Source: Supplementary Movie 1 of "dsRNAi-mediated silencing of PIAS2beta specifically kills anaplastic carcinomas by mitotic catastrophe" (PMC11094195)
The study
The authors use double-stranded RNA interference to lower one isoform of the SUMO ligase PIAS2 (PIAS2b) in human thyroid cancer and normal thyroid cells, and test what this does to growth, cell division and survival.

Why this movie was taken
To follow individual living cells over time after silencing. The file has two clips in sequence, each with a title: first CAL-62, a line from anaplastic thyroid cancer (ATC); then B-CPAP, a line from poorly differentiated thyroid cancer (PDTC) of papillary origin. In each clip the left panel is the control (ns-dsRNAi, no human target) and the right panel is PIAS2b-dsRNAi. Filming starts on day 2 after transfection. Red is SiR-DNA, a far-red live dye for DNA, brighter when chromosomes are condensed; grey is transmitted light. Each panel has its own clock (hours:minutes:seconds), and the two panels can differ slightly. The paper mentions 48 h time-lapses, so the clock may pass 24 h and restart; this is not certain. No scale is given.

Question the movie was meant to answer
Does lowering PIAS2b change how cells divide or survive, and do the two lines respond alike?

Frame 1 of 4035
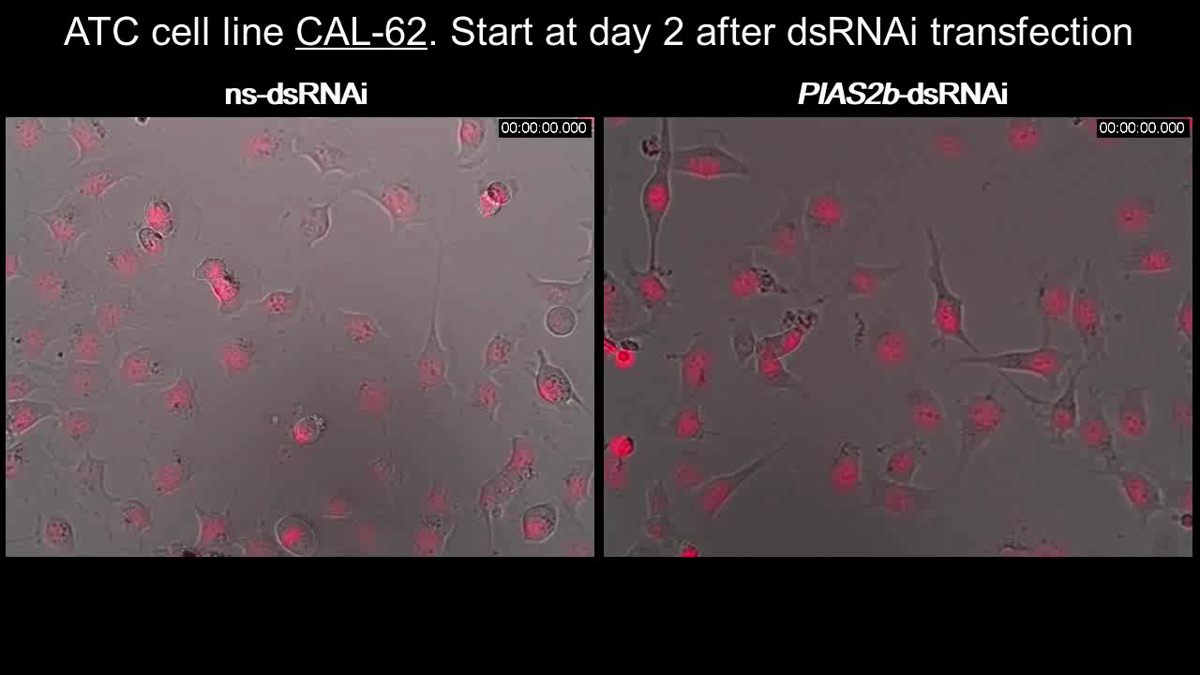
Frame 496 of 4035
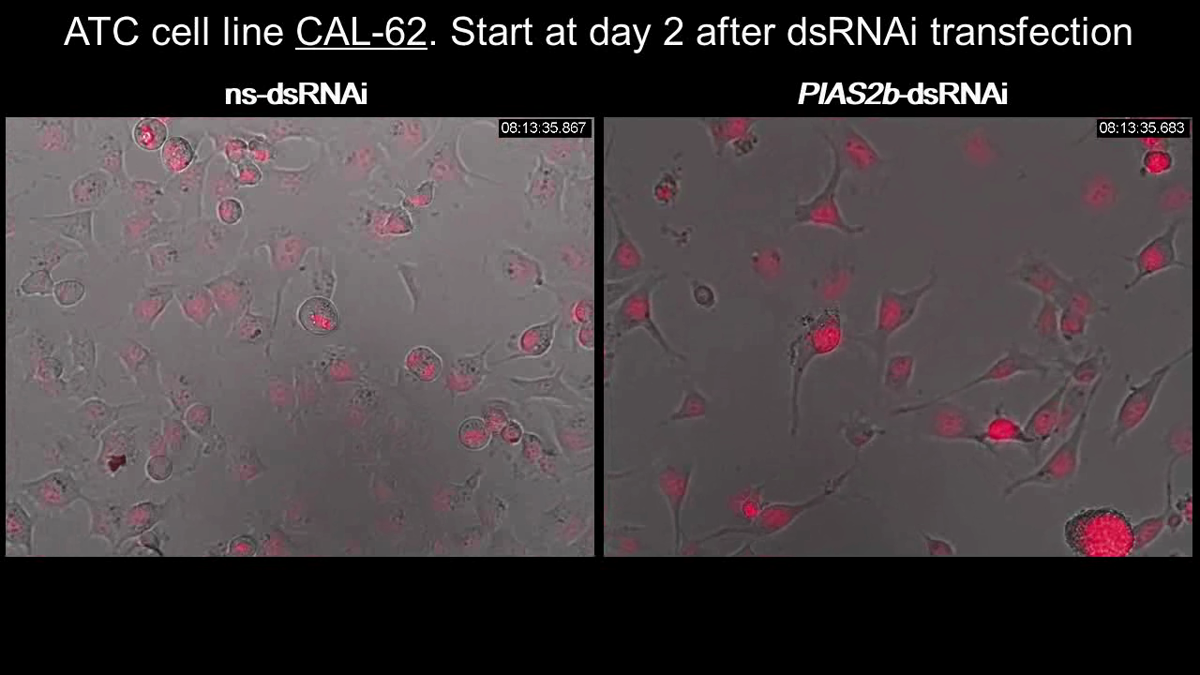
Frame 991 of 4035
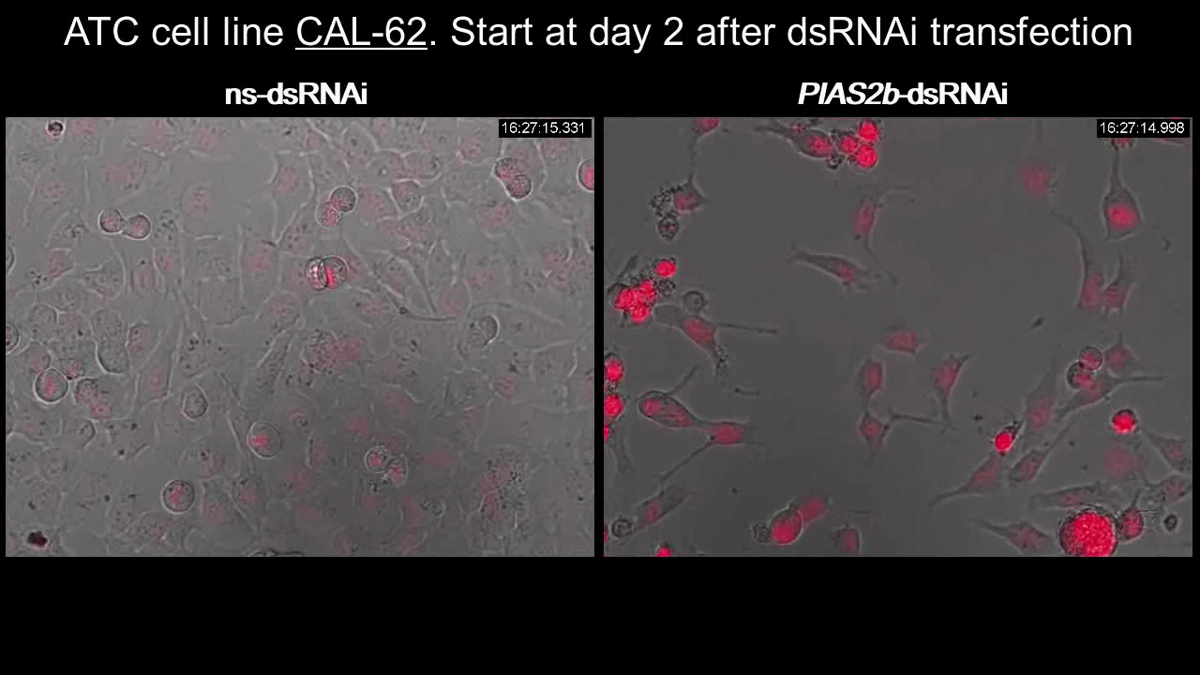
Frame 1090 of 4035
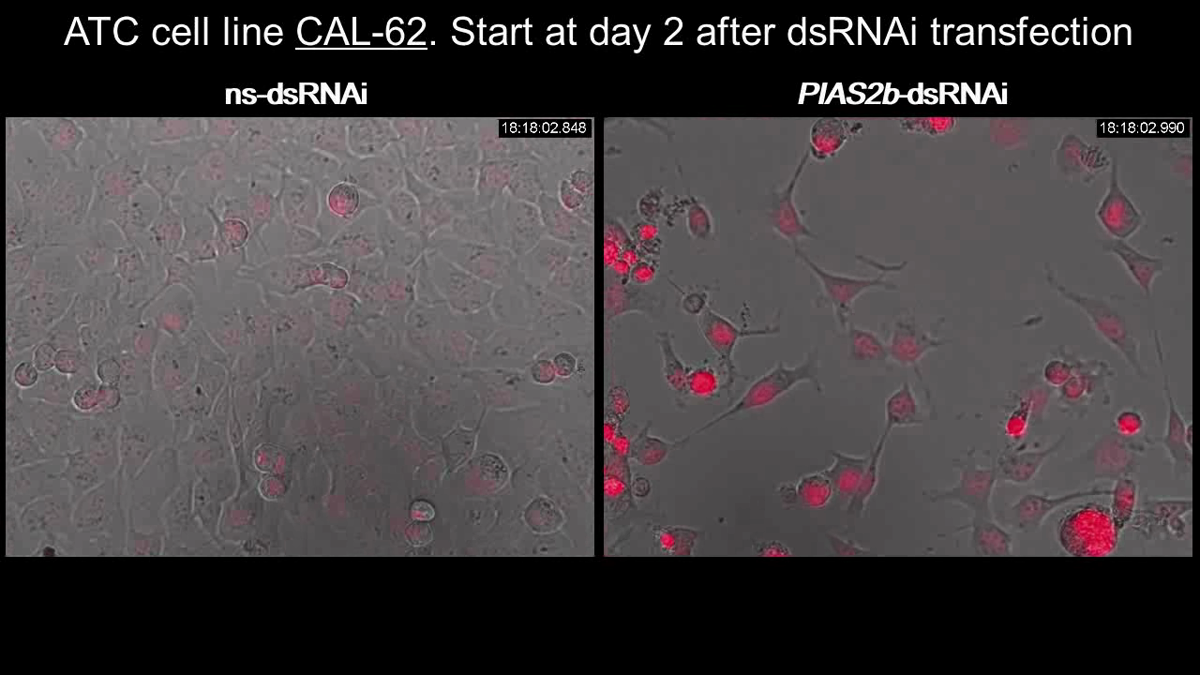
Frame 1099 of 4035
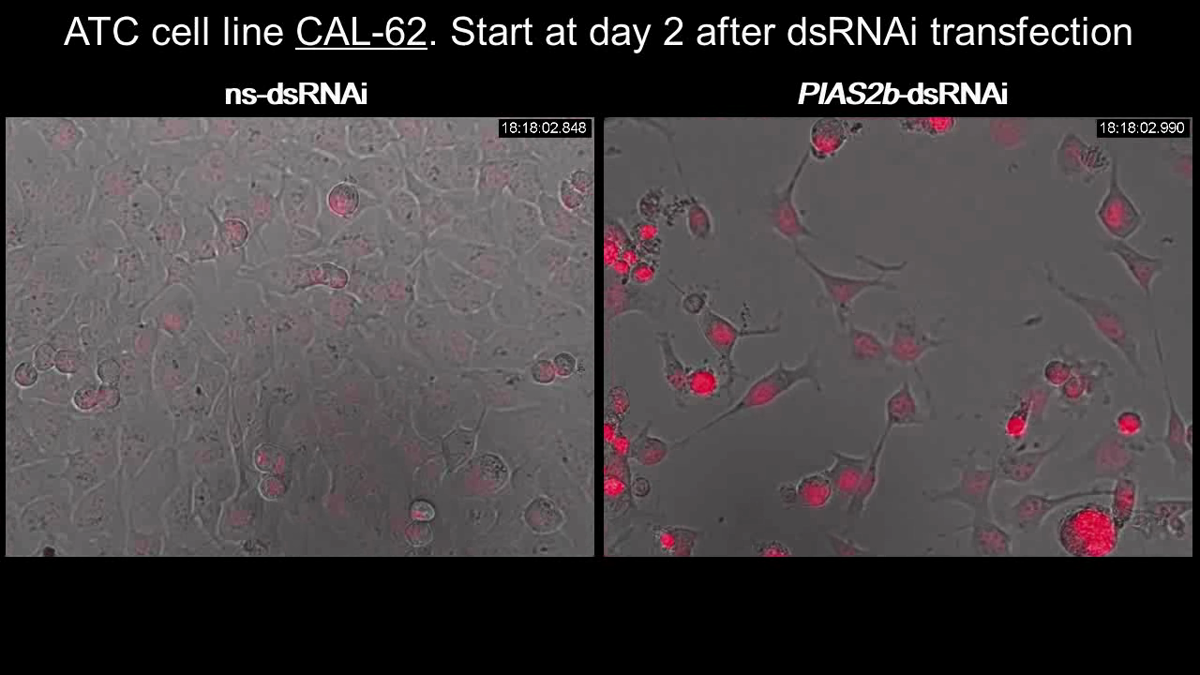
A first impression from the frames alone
A second route to death, starting directly from interphase. Several silenced cells contract, bleb and condense or fragment their chromatin without rounding into mitosis or forming a plate. If PIAS2b loss kills only through faulty division, these cells need an earlier, unseen mitosis as the cause. Otherwise PIAS2b may have an interphase survival role, for example in transcription or DNA repair, both processes in which SUMO ligases are known to act. Their history before day 2 is not in the movie.

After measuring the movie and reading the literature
Some 'mitotic' deaths appear to start in interphase
In one filmed field of PIAS2b-silenced cancer cells, 6 of 20 deaths whose start could be looked at began in flat, spread cells that shrank and bled out blebs within about 10 to 30 minutes without visibly rounding up or lining up chromosomes, and the paper's own figure marks at least one of them as killed at the start of mitosis.

No marker of cell-cycle phase, no filming before day 2 and no matched control death count exist in these data, so the phase at death is inferred and the cause is untested.

Silencing PIAS2b in CAL-62 cells is reported to kill them as mitosis opens. In the one CAL-62 field filmed, 6 of 20 death onsets that I could inspect follow another order: a spread or spindle-shaped cell contracts and blebs, its DNA brightening as it contracts, without visible rounding or plate. Four of 20 round first, including the neighbour that the first reader grouped with the star-shaped cell. Two are daughters dying roughly an hour after a seen division, and 8 are unclear. This is a brightness-triggered sample scored once, not a census.

The star-shaped cell is fully in view for about 4.9 h before death without dividing, and back to frame 1 (9.9 h) with partial clipping at the panel edge. Only this cell has a long history. Eight cells in the same panel complete division with smooth rounding, plate and daughters. They were recognised by their plates, so they do not exclude arrest before a plate.

Mean dye brightness overlaps between dying and metaphase nuclei. Total dye rises two- to threefold in three cleanly measured dying cells, and falls after division in 3 of 5 mitoses. It also rises in the neighbour that rounded first, so it marks dying and not where death began.

The paper took intense SiR-DNA as mitosis and has no interphase class. Its Supplementary Fig. 4a shows this field at frame ~904. Three 'G2/M-Prophase' arrowheads surround the star, its partner and a third cell; allowing one for an adjoining large cell, at least one spread-to-blebbing cell is so labelled. That makes the label doubtful there, and gives no corrected fraction.

A bad division before filming remains the strongest rival as cause. Missed brief prophase, long-dsRNA sensing and dye damage also remain. Control cells with control dsRNA and the same dye keep dividing, though their deaths were not countable. Caspase and RIPK1 inhibitors did not restore growth, so 'apoptosis-like' refers to shape.

Movie 2 could not be scored. Limited searches found no report of interphase death after PIAS2 loss. The interphase-shaped route is seen; a PIAS2b survival role is not shown. The deciding test is phospho-H3 or FUCCI at the onset of blebbing, plus a G1 block after silencing.

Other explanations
These are not exclusive; 1, 3, 4 and 5 concern cause, 2 concerns phase.
1) Delayed result of a faulty mitosis before filming: 0.45 as cause of some. For: 2/20 deaths are daughters dying about an hour after division; star and partner are joined and may be sisters (inference). Against: no mitosis seen in the star for 4.9 h, probably 9.9 h.
2) Death in G2 or early prophase, the authors' reading: 0.25 for the 6 clear cells. For: 4/20 round first; early DNA brightening. Against: no smooth rounding in the 6.
3) Effects of transfected long dsRNA (PKR, OAS/RNase L): 0.2. For: known sensing pathways (abstracts only). Against: the control panel, with control dsRNA, becomes confluent; the paper reports rescue depending on PIAS2b SUMOylation activity.
4) SiR-DNA or light damage as sole cause: 0.1. For: 0.25-1 uM causes damage and G2 delay. Against: 0.1 uM used here, and control cells divide.
5) Interphase survival role of PIAS2b: 0.15; no direct evidence.

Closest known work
Nearest opened: PMC11094195 (source). Same cells and deaths, called mitotic catastrophe at prophase. Left as new: the spread-to-blebbing order in 6/20 onsets and the mismatch with at least one figure label.
PMC5962532 (opened, passages): SiR-Hoechst DNA damage and G2 delay; bears on an artefact only.
PMC11239897 (opened): correction of a movie title; irrelevant to this point.
Not opened, abstracts only: PMC10509460 (SiR-DNA anaphase bridges); PMC10497417 (SUMO-NIP45 interphase pathway that prevents mitotic failure; different genes, not this death); PMC11735404 (timing of death relative to mitosis after DNA breaks; different trigger).
Two PIAS2 searches returned no paper on interphase death after PIAS2 loss; a limited search.

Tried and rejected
Star as daughter of the 3:11 division: rejected, its track runs elsewhere. Repeated frames: excluded by using distinct samples. Brightness as a mitosis test: fails, dying and metaphase nuclei overlap. Integrated dye as a test of origin: fails, it also rises in the rounding neighbour, and only 3 of 5 mitoses behave as expected. Segmentation failed for A before the event, for B, for 722 before the event and for the 155 mitosis; partner values merge with the star after contraction. B's numbers show no clear rise (mean 55-77), so B rests on images only. Control death count: unreliable, the relative threshold picked up ordinary nuclei, and fading or dilution of control red makes the fixed threshold in a check blind to dim deaths. Movie 2: not scorable.

